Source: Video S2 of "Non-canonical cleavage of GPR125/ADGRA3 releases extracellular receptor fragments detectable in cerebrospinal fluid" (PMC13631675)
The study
The authors express tagged human GPR125 in cultured cells and ask how the receptor is processed and where its N-terminal and C-terminal parts are located.

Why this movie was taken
It follows receptor labelled at the surface of live, non-permeabilised HEK293T cells, transiently transfected with human GPR125 carrying an N-terminal FLAG tag and an α-bungarotoxin binding site in extracellular loop 2. Cells were stained on ice; the microscope chamber was then turned up to 37°C. Only the FLAG label is shown (red: anti-FLAG M1 plus Alexa Fluor 568 secondary antibody), reporting the receptor's N-terminal part. The loop 2 label (Alexa Fluor 488) and nuclear Hoechst are in companion movies. Spinning-disk confocal, 63x objective, one panel. No clock is visible; frame interval is not stated. The related figure spans 0 to 39 min, but whether this movie covers the same span is unsure. The white bar is probably 10 µm, as in that figure.

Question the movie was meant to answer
Where is the N-terminal label, and does its distribution change over time?

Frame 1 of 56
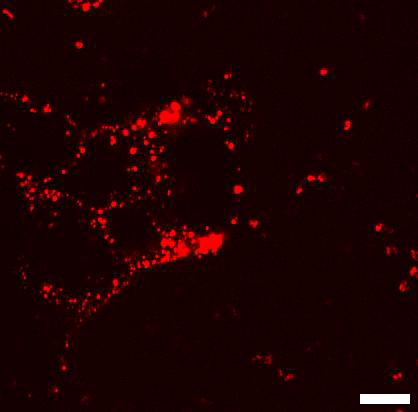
GPR125 is an adhesion receptor: a long extracellular N-terminal part sits in front of seven membrane-spanning helices. Many receptors in this family cut themselves at a GAIN domain near the membrane, leaving two fragments that can stay non-covalently paired or separate; for GPR125 a cut has been proposed from fragment sizes, but its exact site was not established [PMC12059339]. Here M1 antibody marks the FLAG-tagged N-terminal part, so the label follows that part whether or not the rest of the receptor is still attached. Staining intact cells on ice restricts labelling largely to receptor exposed outside and holds endocytosis back. Warming restores membrane flow and vesicle traffic, testing whether the N-terminal part stays at the surface, enters the cell or is released.

At the start, the N-terminal part is already in discrete puncta. The companion channels show that the most heavily labelled cells, including one wedged between the large cell and its neighbour, carry loop 2 label as continuous membrane lines, whereas FLAG follows those lines only in spots. The two very bright accumulations are loop 2-rich cell edges, so they contain receptor. Antibody cross-linking, receptor clustering or uptake before the first frame could make the FLAG punctate. The broad band of puncta beside the large dark interior lies over the wedged cell, where a haze of loop 2 label suggests membrane seen face-on. Isolated spots beyond the group could be released material or antibody aggregates.

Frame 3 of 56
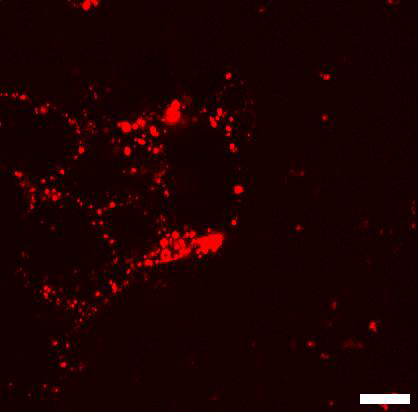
The N-terminal part stays mainly at the cells' margins and contacts, but the clusters carrying it are mobile. Over the labelled cell wedged beside the large dark interior, many separate puncta give way to fewer, coarser ones near its upper end, while the accumulation above splits into two bodies and then closes up again. Clusters colliding in fluid membrane, antibody cross-linking or early endosomes fusing could each do this, and so could movement through the focal plane. Beside the lower accumulation, which itself holds its place, rounded profiles become distinct and one looks hollow. That would fit label on the wall of a vesicle or of a small membrane protrusion, so it is not yet proof of uptake. The nuclear interiors remain dark.

The isolated spots beyond the group change position completely from frame to frame, so most drift in the medium. They carry no detectable loop 2 label in the companion channel, unlike equally bright bodies in the two accumulations. They are therefore probably antibody aggregates or N-terminal part without the rest of the receptor, rather than receptor on attached cells.

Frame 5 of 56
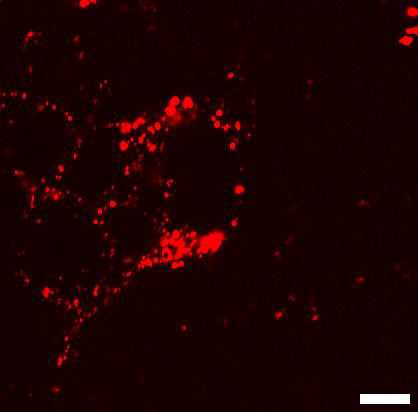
The clusters carrying the N-terminal part keep rearranging, but the label does not visibly move into the dark interiors. The upper accumulation stretches and then resolves into three rounded bodies above a fainter haze. Having split, closed and separated again, it is probably a loose group of distinct bodies shifting through the focal plane, which weakens fusion as an explanation there.

Beside the lower accumulation, the rounded profiles pack together, two bodies appear just outside its border, and the smooth line there becomes lumpy. The hollow profile persists in nearly the same place, so it is probably a real membrane-bounded structure rather than a chance ring of puncta; it could still be an endosome or a surface bleb. Two spots on the large cell's free margin barely move, as if anchored.

The large dark interior, about 11 by 18 µm, is not all nucleus: nuclear stain fills only its upper part, about 12 µm across, so cytoplasm below it is also free of FLAG. This says little about uptake, because the cell's free margin has almost no loop 2 label and it probably exposes little receptor. The more heavily labelled neighbours are the better place to look.

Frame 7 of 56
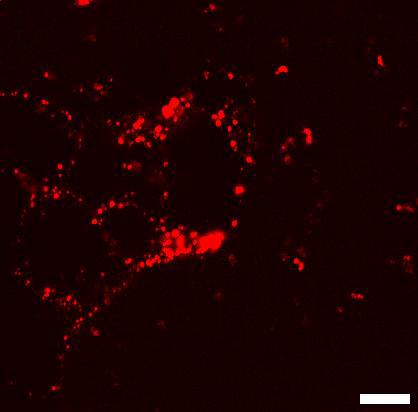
The N-terminal part is still concentrated along cell margins and contacts, and its clusters are reshuffling without a sustained inward shift. Over the wedged cell beside the large one, coarse bodies dim or disappear while smaller puncta stand out, reversing the coarsening seen earlier; movement through the focal plane or clusters coming apart therefore fits better than steady fusion. The two bodies outside the lower border are gone, and the hollow profile is no longer distinct, so I was too confident that it was a lasting membrane-bounded structure.

Puncta now trace a clearer arc around a smaller dark interior, which the nuclear stain shows to be a nucleus. On the large cell's upper free side, an inner row of puncta lies roughly 3–4 µm inside a faint outer one. Neither row follows a clear loop 2 membrane line, so the outer one cannot simply be taken as receptor-bearing plasma membrane with endosomes inside it; puncta on sloping membrane would look similar. The two anchored spots still hold their places. They are bright for FLAG but almost lack loop 2 label, which fits adsorbed antibody or N-terminal part without the rest of the receptor better than clusters of intact receptor.

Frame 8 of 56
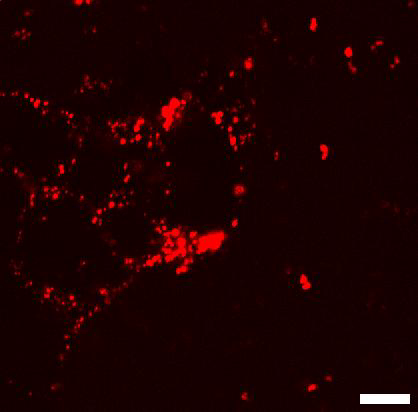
The N-terminal part continues to redistribute within the cells' peripheral zones, and the large interiors stay dark, so there is still no sustained inward movement. Beside the lower accumulation, a new body lies about 3 µm outside the border, joined to it by a short chain of puncta. In the companion channels this group is FLAG-only and lies beyond the loop 2-marked cell edge, so a drifting aggregate that has touched the cell is likelier than receptor on a membrane protrusion; one frame cannot show release.

The upper accumulation gains a tail along the large cell's edge, again consistent with a loose group rearranging. On that cell's upper free side, puncta now lie between the two rows I described. That weakens my separation into two rows and favours a broad strip of sloping membrane, though vesicles may be mixed in. One anchored spot keeps its place but looks broader and mottled, suggesting a cluster or small membrane-bounded body changing focus.

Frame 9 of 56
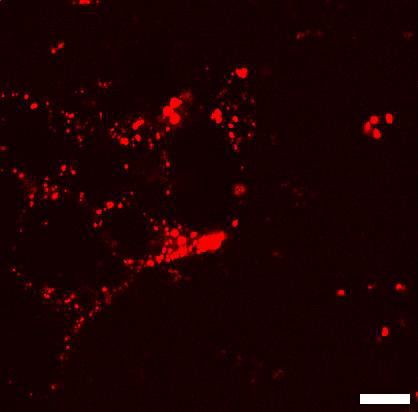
The N-terminal part stays in the cells' peripheral zones, and most of its clusters jitter locally rather than travel inward. On the large cell's upper free side, several puncta keep nearly the same places while the brightest ones at the tip rearrange, as expected for label confined to a patch of membrane or to slow-moving vesicles beneath it. The body outside the lower border is gone, leaving only faint puncta nearby, so it was transient, as passing material would be.

The upper accumulation has lost its tail and again resolves into three rounded bodies, each about 2 µm wide. A cell-free group of four bodies of similar size now drifts in the medium, but the likeness stops at size: the bodies in the accumulation carry strong loop 2 label, whereas medium bodies carry none that can be detected. The accumulation is therefore receptor held by a labelled cell edge, either clustered on the surface or in vesicles, rather than drifting aggregates stuck to the cell. The mottled anchored body persists unmoved, which makes a brief focus change less likely to explain its broadened look.

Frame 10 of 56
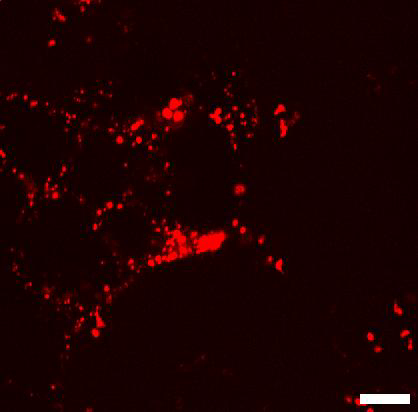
The N-terminal part remains in the peripheral zones of the cells, with no net movement into the dark interiors. On the large cell's upper free side, the bright body at the tip is gone, leaving one small punctum, while the two-lobed body and many small puncta below it stay close to where they were. The small puncta therefore behave as cell-associated receptor; the tip body was probably a loosely attached aggregate or a protrusion that left the focal plane.

From the cell's lower corner, a broken line of new bodies reaches about 12 µm outward, starting beside the anchored spot. Receptor clusters on a thin protrusion or retraction fibre could produce this, but so could drifting aggregates that happen to line up, since similar bodies also appear in the medium about 5 µm from the upper free side. Whether the line persists will help separate these.

The upper accumulation keeps its three rounded bodies, now in a tight triangle, so they are held together while shifting relative to each other.

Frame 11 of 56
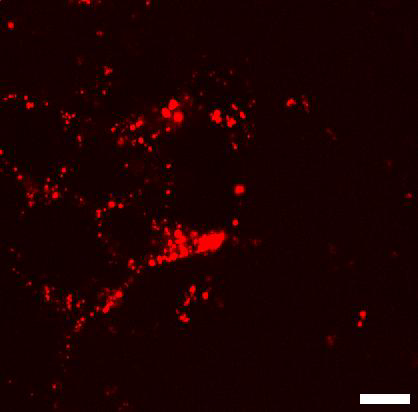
The N-terminal part divides more clearly into two pools: receptor held on the cells and label drifting past them. The line reaching out from the large cell's lower corner has almost gone, leaving the anchored spot and faint traces nearby. That favours aggregates that happened to line up over receptor on a retraction fibre, although a fibre leaving the focal plane is not excluded. A loose group of bodies has meanwhile appeared in the cell-free space about 7 µm below the lower border. With no visible link to the cell, it is probably more drifting material, not evidence of release.

The cell-held clusters shift only slightly: the lower accumulation and its row of puncta hold their places, the upper three bodies keep their triangle, and the mottled anchored body looks more compact, so focus may explain its texture after all. Farther along the lower margin, bright bodies have been replaced by a different elongated group, perhaps aggregates touching the membrane. The large interiors remain dark, with no net inward movement.

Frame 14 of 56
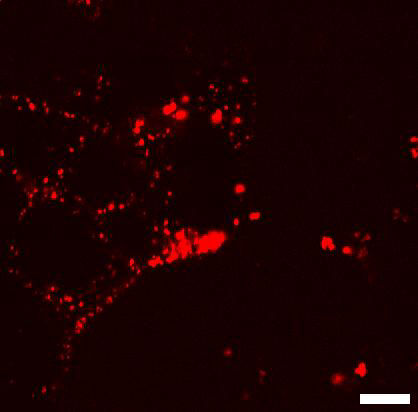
The N-terminal part stays on the cells' margins and contacts, while the label in the medium has turned over completely. The loose group below the lower border is gone, and other bodies occupy the cell-free space, one only about 4 µm from the small anchored spot. This quick replacement fits drifting aggregates or shed material, and proximity alone does not show that the cell released it.

Along the lower margin, the elongated group has vanished and left a fine line of small puncta on the cell edge. That supports my guess that aggregates were touching the membrane, and it suggests that the small puncta are the better guide to cell-held receptor.

The lower accumulation and both anchored spots hold their places, although the puncta beside the accumulation now look more merged, through crowding or focus. The upper triangle loosens, and a smaller body stands out beside it, again as a loosely held group would. The large interiors remain dark, so uptake is still not evident.

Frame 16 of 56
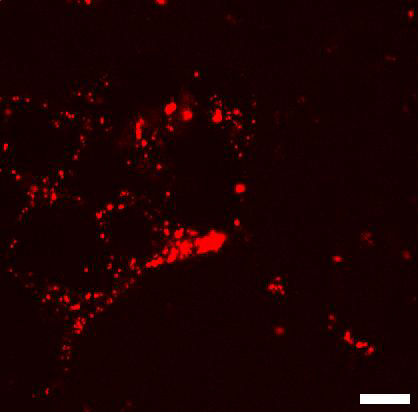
The N-terminal part remains on the cells' margins and contacts, where its clusters shift by only a micrometre or so, while the label in the medium is again completely replaced. A chain of bodies about 10 µm long now lies in the cell-free space with no visible link to any cell. Drifting aggregates can therefore form lines on their own, which further weakens the retraction-fibre reading of the earlier line. The body beside the small anchored spot has gone, but both anchored spots stay.

The lower accumulation keeps its position, but its edge roughens and its bright outer part stands slightly apart from the puncta beside it. A bright loop 2 line runs through that gap, joining the border between labelled cells, so the two parts probably lie on opposite sides of a cell contact, with FLAG in bodies flanking the membrane rather than along it. In the upper group, one body fades to haze while two stay bright, probably through defocus. A small punctum just beyond this group holds its place briefly, so it may be attached to the cell edge.

The large interiors stay mostly dark, with no clear inward shift.

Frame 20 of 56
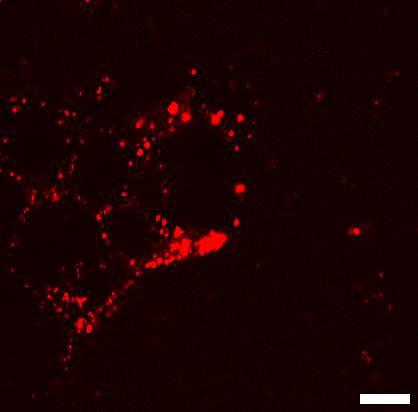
The N-terminal part appears in fewer, rounder bodies, but the plane being viewed through the cells is changing too. Over the wedged cell beside the large one, fine puncta continue to thin out, and its nucleus becomes clearer there in the companion channel. The image is therefore passing from its membrane-rich surface toward nuclear level, which would remove surface puncta without any gathering. Near its upper end, an elongated body gives way to smaller ones, two of which join into a V and then part as round bodies. Such joining and parting fits endosomes docking and separating or antibody-linked surface clusters. On the large cell's upper free side, fine puncta also thin, leaving bodies about 1–2 µm across.

Within the lower accumulation, the gap between the bright outer part and its neighbours becomes clearer. The loop 2-marked border between cells still runs along it, so the bodies on either side are probably in different cells. The small punctum beyond the upper group holds its place within about a micrometre, so it is probably attached. Both anchored spots stay, the medium label keeps turning over, and the nuclear interiors remain dark.

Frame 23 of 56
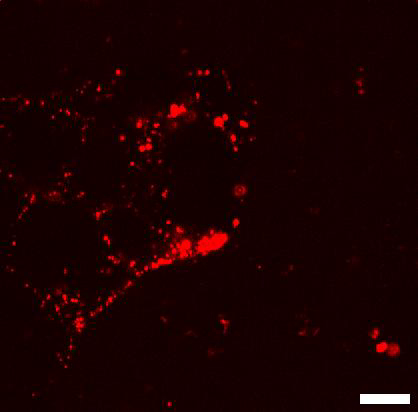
The cells keep the N-terminal part in their peripheral zones, and the coarser bodies have lasted. On the large cell's upper free side, separate bodies persist in every frame with only local regrouping, and over the wedged cell two round bodies come to lie side by side. Both of these carry loop 2 label and overlie that cell's emerging nucleus, so they are receptor-containing bodies above or below it in depth, either on the membrane or in endosomes. Their persistence shows durable bodies, not that fine puncta were gathered into them, since the plane is still changing.

The larger anchored body changes from solid to mottled to a ring with a central dot, while staying in place. A labelled vesicle or bleb wall could look like this, but concentric rings also arise from defocus, and one body in the upper group fades to a similar haze.

Puncta trace the neighbouring cell's upper margin more continuously, probably as more of that membrane enters focus. One faint punctum about 8 µm beyond the lower accumulation brightens in place, so not all label outside the cells drifts; some may stick to the substrate or to a thin, unlabelled cell extension. The nuclear interiors remain dark within the focal plane.

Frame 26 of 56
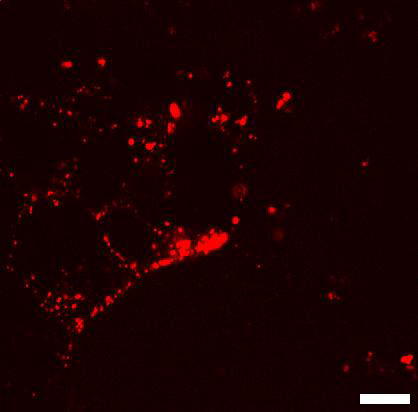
The cells still hold the N-terminal part in their peripheral zones, now as bodies that regroup locally, with no sustained movement into the dark interiors. In the upper accumulation, the companion bodies fade out and one smooth oval body remains through three successive frames. Its neighbours had already blurred, and the remaining body does not gain the label they lose, so they more likely left the focal plane than fused with it. It carries strong loop 2 label, whereas groups drifting in the medium do not, so it is receptor held by the cell rather than a stuck aggregate.

In the neighbouring cell's lower corner, the puncta look rounder and more separate, as endosomes or tightened surface clusters would. A line of puncta also sharpens along one side of the smaller nucleus, probably membrane or vesicles at its rim coming into focus.

The more continuous upper margin I described in the neighbouring cell has broken up again, so it was not a lasting change. The larger anchored body dims to a mottled disc, which favours defocus over a vesicle wall. The faint punctum beyond the lower accumulation stays fixed, so it is probably attached.

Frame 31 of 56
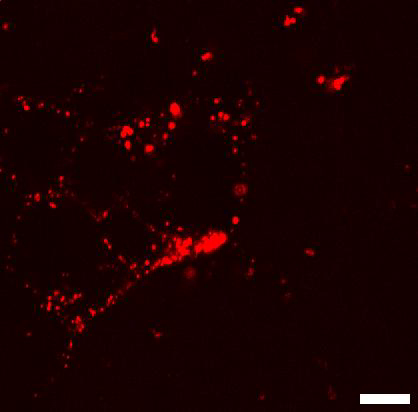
The cells keep the N-terminal part in discrete bodies within their peripheral zones, and these again regroup without moving steadily into the dark interiors. On the large cell's upper free side, bodies separate and round up over several frames, while small puncta below them form a broken line down the free margin. Endosomes or surface clusters just under or on that edge would both look like this. Over the wedged cell, round bodies crowd into a brighter group.

The upper accumulation has stayed one smooth oval body throughout, about 2.5 by 3.5 µm, and its companions have not returned. It has not grown or gained the label they carried, so their loss from focus remains the better explanation.

Bodies that touched the lower accumulation and the larger anchored spot were gone a frame later, so contact alone did not capture them. The faint punctum beyond the lower accumulation is still present, but it has begun to move, shifting about 1.5 µm toward the accumulation by the end while a drifting body passes close by. That slow, directed shift fits attachment to a thin cell process that is shortening, or to the moving cell edge, better than attachment to a fixed substrate.

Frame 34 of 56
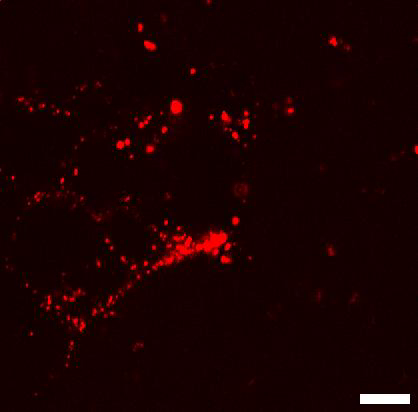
The cells keep rearranging the N-terminal part near their edges. On the large cell's upper free side, three small neighbours and an elongated body beside them draw together into one irregular body, and a second pair there packs closely without fully merging. Endosomes docking, or antibody-linked surface clusters colliding, could both do this. The fine puncta below them fade, probably through defocus, and a nucleus is emerging just beyond these bodies, so the plane there is changing and their loss need not mean they joined the larger ones.

The upper accumulation briefly grows a tail, then rounds up to about 3 µm across without gaining label. Its compact shape lasts, as a durable receptor-rich body would, and gives no sign that it absorbed its former companions.

At the lower accumulation, several bodies now sit against the outer edge. They carry FLAG without loop 2 label and lie beyond the loop 2-marked border, so drifting material is likelier than blebbing or cluster rearrangement. Another body lingered just below this border before vanishing, so release is not shown. The faint punctum beyond the accumulation continues its slow approach. The large interiors remain dark.

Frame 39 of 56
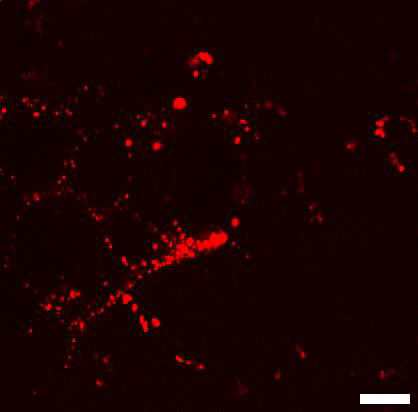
The cells keep the N-terminal part in their peripheral zones, and what looks like compaction over the wedged cell is more probably a change of focus. A touching pair lies there, then one partner spreads into a diffuse haze and fades while the other stays sharp and remains as the round body seen to the end of this interval. About half of the pair's label goes with the lost partner, so fusion is not supported. Likewise, the irregular body on the upper free side fades to a haze and its neighbouring pair becomes small puncta, so I overstated the gathering there. The wedged cell's nucleus is now plainly in view, showing how far the plane has moved through it.

At the lower accumulation, the bodies against the outer edge vanish at once, others visit briefly, and the edge ends smooth. That favours passing material over blebbing or shedding. Likewise, bodies lie free of the lower border a frame before a chain about 7 µm long touches it, so these look more like arrivals from the medium than release.

The faint punctum beyond that accumulation has drawn nearer, to about 5 µm, moving with a steadiness that drifting bodies lack; a shortening thin process could carry it. The nuclear interiors remain dark within the focal plane.

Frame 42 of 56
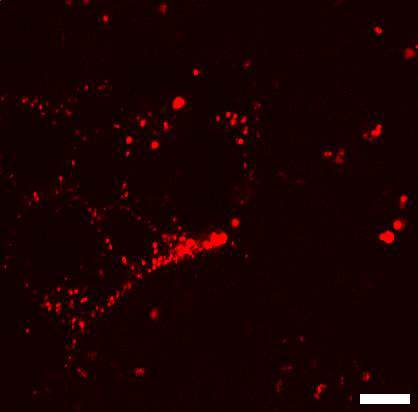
The cells still hold the N-terminal part in their peripheral zones, and the bodies over the wedged cell look durable. The surviving round body of the former pair, another body nearby and the upper accumulation all persist with shifts of only about a micrometre. All three carry loop 2 label, so they contain receptor, but this does not decide between surface clusters and endosomes.

On the large cell's upper free side, the haze resolves into a tight arc of separate bodies, with a fainter outer row roughly 3 µm beyond it. The two rows I later discounted are therefore distinct again. Endosomes inside plasma membrane would look like this, but no loop 2 membrane line marks the outer row, and a further nucleus has come into view just beyond the arc, so label on another overlapping cell is also possible. The arc's return suggests that its earlier fading was mostly defocus.

The chain touching the lower border leaves within one frame, as passing material would. A body then appears about 4 µm outside that border and farther away next, but it was not seen leaving the cell. Both anchored positions remain labelled, though the larger one is now only a faint disc, and the large interiors stay dark.

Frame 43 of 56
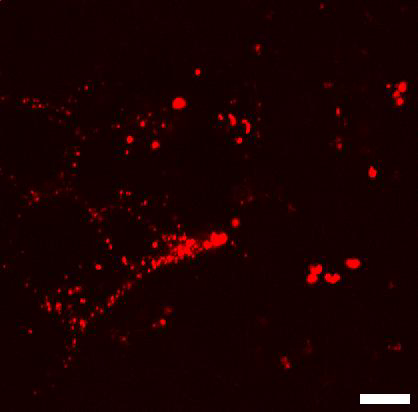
The cell rearranges the N-terminal part on its upper free side, where the tight arc of separate bodies becomes two curved, elongated bodies about 2.5–3 µm long, with a round body on either side of the pair still distinct. Endosomes lining up, fusing or forming tubules could produce this, but so could surface clusters packing along a curved strip of membrane. Because earlier joining here came apart again, one frame does not establish fusion. The faint outer row persists, so two levels of label remain, although small puncta farther down the free margin fade.

At the upper contact, the two round bodies and the upper accumulation hold their places, supporting durable clusters or endosomes there. The larger anchored body is now a faint haze with small puncta, probably through further defocus; the smaller anchored spot is unchanged. The medium label turns over again, and the large interiors remain dark, so there is still no clear inward transfer.

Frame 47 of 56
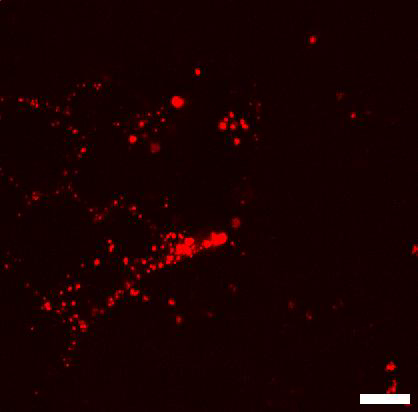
The cell again separates the N-terminal part on its upper free side into discrete bodies. One of the two curved bodies blurs, the other breaks up, and about six mostly round bodies remain, so those curved shapes were probably crowded clusters or docked vesicles rather than a lasting fused compartment or tubule.

Durability at the upper contact also needs qualifying. One round body dims abruptly to a hazy disc, while its partner and the upper accumulation stay bright, which points to local defocus more than general bleaching.

The smaller anchored spot dims and mottles over several frames, much as the larger one did; that fits slow vertical movement of this free edge. Along the lower row and the neighbouring cell's margins, puncta look rounder and better separated, through compaction or improved focus.

Bodies touching the lower border appear within one frame, together with others lying free nearby, so arrival from the medium remains likelier than release. The large interiors stay dark.

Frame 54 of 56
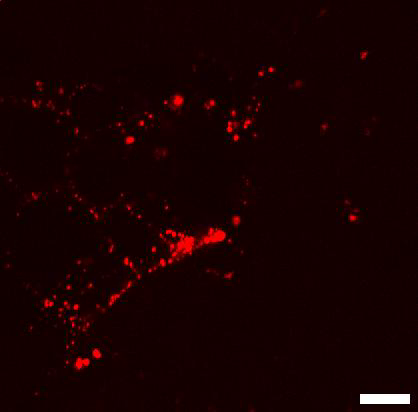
The cells still hold the N-terminal part in their peripheral zones near the end of the movie, and the large interiors show no sustained inward transfer. The smaller anchored spot, which had dimmed and mottled, brightens again in place. Its recovery supports slow vertical movement of this free edge over bleaching or loss of label. Over the wedged cell, the hazy partner returns almost to full brightness for one frame, then blurs again and fades, while its neighbour and the upper accumulation persist. That brief return shows that its dimming was at least partly movement through focus; because it overlies a nucleus in the companion channel, it lies at a depth above or below it, not inside it as the flat view might suggest.

Once the visiting bodies leave the lower border, a fine row of puncta remains throughout and partly merges toward the lower end, as surface clusters crowded along a cell edge would. On the upper free side, bodies blur and separate again; the outer row is now clearer, with label nearly bridging the gap, so the two levels are not sharply distinct compartments.

Three bright bodies appear beside the neighbouring cell's lower tail within one frame. That abruptness fits material arriving from the medium, not local clustering or release.

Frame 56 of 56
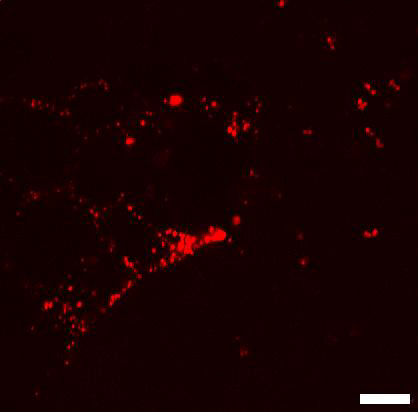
The cells end the movie with the N-terminal part still in discrete bodies along their margins and contacts. The lower accumulation, its row of puncta and the smaller anchored spot hold their places, while the large interiors stay dark. The three bright bodies beside the neighbouring cell's tail vanish within one frame and leave its fine puncta in place, supporting passing material there too. A curved line of fine puncta lengthens along that cell's upper margin, probably as more membrane enters focus.

On the large cell's upper free side, the inner bodies pack closer again and the outer row persists. Over the wedged cell, the hazy partner fades further beside a bright neighbour, again more like defocus than bleaching.

Overall, FLAG signal over the cells has fallen by about half, as has loop 2 signal, so bleaching and the changing plane must explain much of the thinning. The label rearranges locally without sustained inward transfer or clear release. Peripheral endosomes remain likely in the lower accumulation, where FLAG bodies sit just inside a loop 2-marked edge, but folded surface membrane is not excluded. The accumulations still contain both labels, while the bodies in the medium contain only FLAG.

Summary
GPR125 is an adhesion receptor whose long extracellular part precedes a seven-helix membrane domain. Antibody bound to its FLAG tag on chilled cells follows that N-terminal part after warming. No clock or interval is given, so times are frame numbers.

At frame 1, the label is already punctate, with dense accumulations at two edges. Companion channels of the same field show that the accumulations are loop 2-rich edges, that the dark interiors are largely nuclei, and that a heavily labelled cell is wedged between the large cell and its neighbour. Fine puncta over that wedged cell thin out (frames 1, 20, 39) as its nucleus comes into view, so a changing focal plane explains much of the loss. The upper accumulation opens into three bodies by frame 9 and is one compact body from about frame 26; its companions blurred away without adding to it. The lower accumulation stays in place but looks narrower by frame 56. FLAG and loop 2 signals over the cells both fall by about half, probably through bleaching and focus.

Bodies in the medium turn over constantly and sometimes touch cells, but none was seen leaving one.

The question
The movie answers this partly. The N-terminal label is in discrete bodies in the cells' peripheral zones, with further bodies in the medium (frames 1, 20 and 56). Its distribution changes by local regrouping, without steady inward movement. In the lower accumulation, FLAG bodies lie roughly 0.5 µm inside the loop 2-marked edge from the start and flank a cell–cell border rather than following it. That suggests vesicles already taken up or membrane folds; without depth, uptake is likely but not proven, and its onset is not seen. Release is not shown. In this field the two labels still overlap in the accumulations at the end, so their separation there is not evident; separation elsewhere is hard to judge because both labels fade.

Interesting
1. On the wedged cell, loop 2 label is a continuous membrane line while FLAG is mostly spots (frames 1, 20, 39). This could be early uptake, clustering by bivalent antibodies, or N-terminal part already lost from smooth membrane. I am confident of the difference, unsure of its cause. M1 binding to FLAG needs calcium, so brief chelation would strip surface label and spare internal label; z-stacks and Fab fragments would test focus and cross-linking.

2. The lower accumulation stays at one edge throughout (frames 1–56) and carries both labels, so it is receptor-rich rather than a stuck aggregate. Nearby, a faint punctum about 8 µm away at frame 23 closes to about 5 µm by frame 39, perhaps on a shortening process. Membrane, actin and adhesion markers, plus photobleaching recovery, would help.

3. Bodies in the medium resemble the cells' FLAG bodies in size (frames 9 and 39) but have no detectable loop 2 label, as is nearly true of the large cell's two anchored spots. Antibody aggregates or separate N-terminal part fit; vesicles carrying the whole receptor fit poorly. For another adhesion receptor, GPR133, an antibody to the N-terminal part raised its amount in the medium in only half of experiments [PMC9133650], so the stain itself might promote release. Untransfected cells given the same antibodies, and blotting cleared medium for FLAG, would distinguish them.

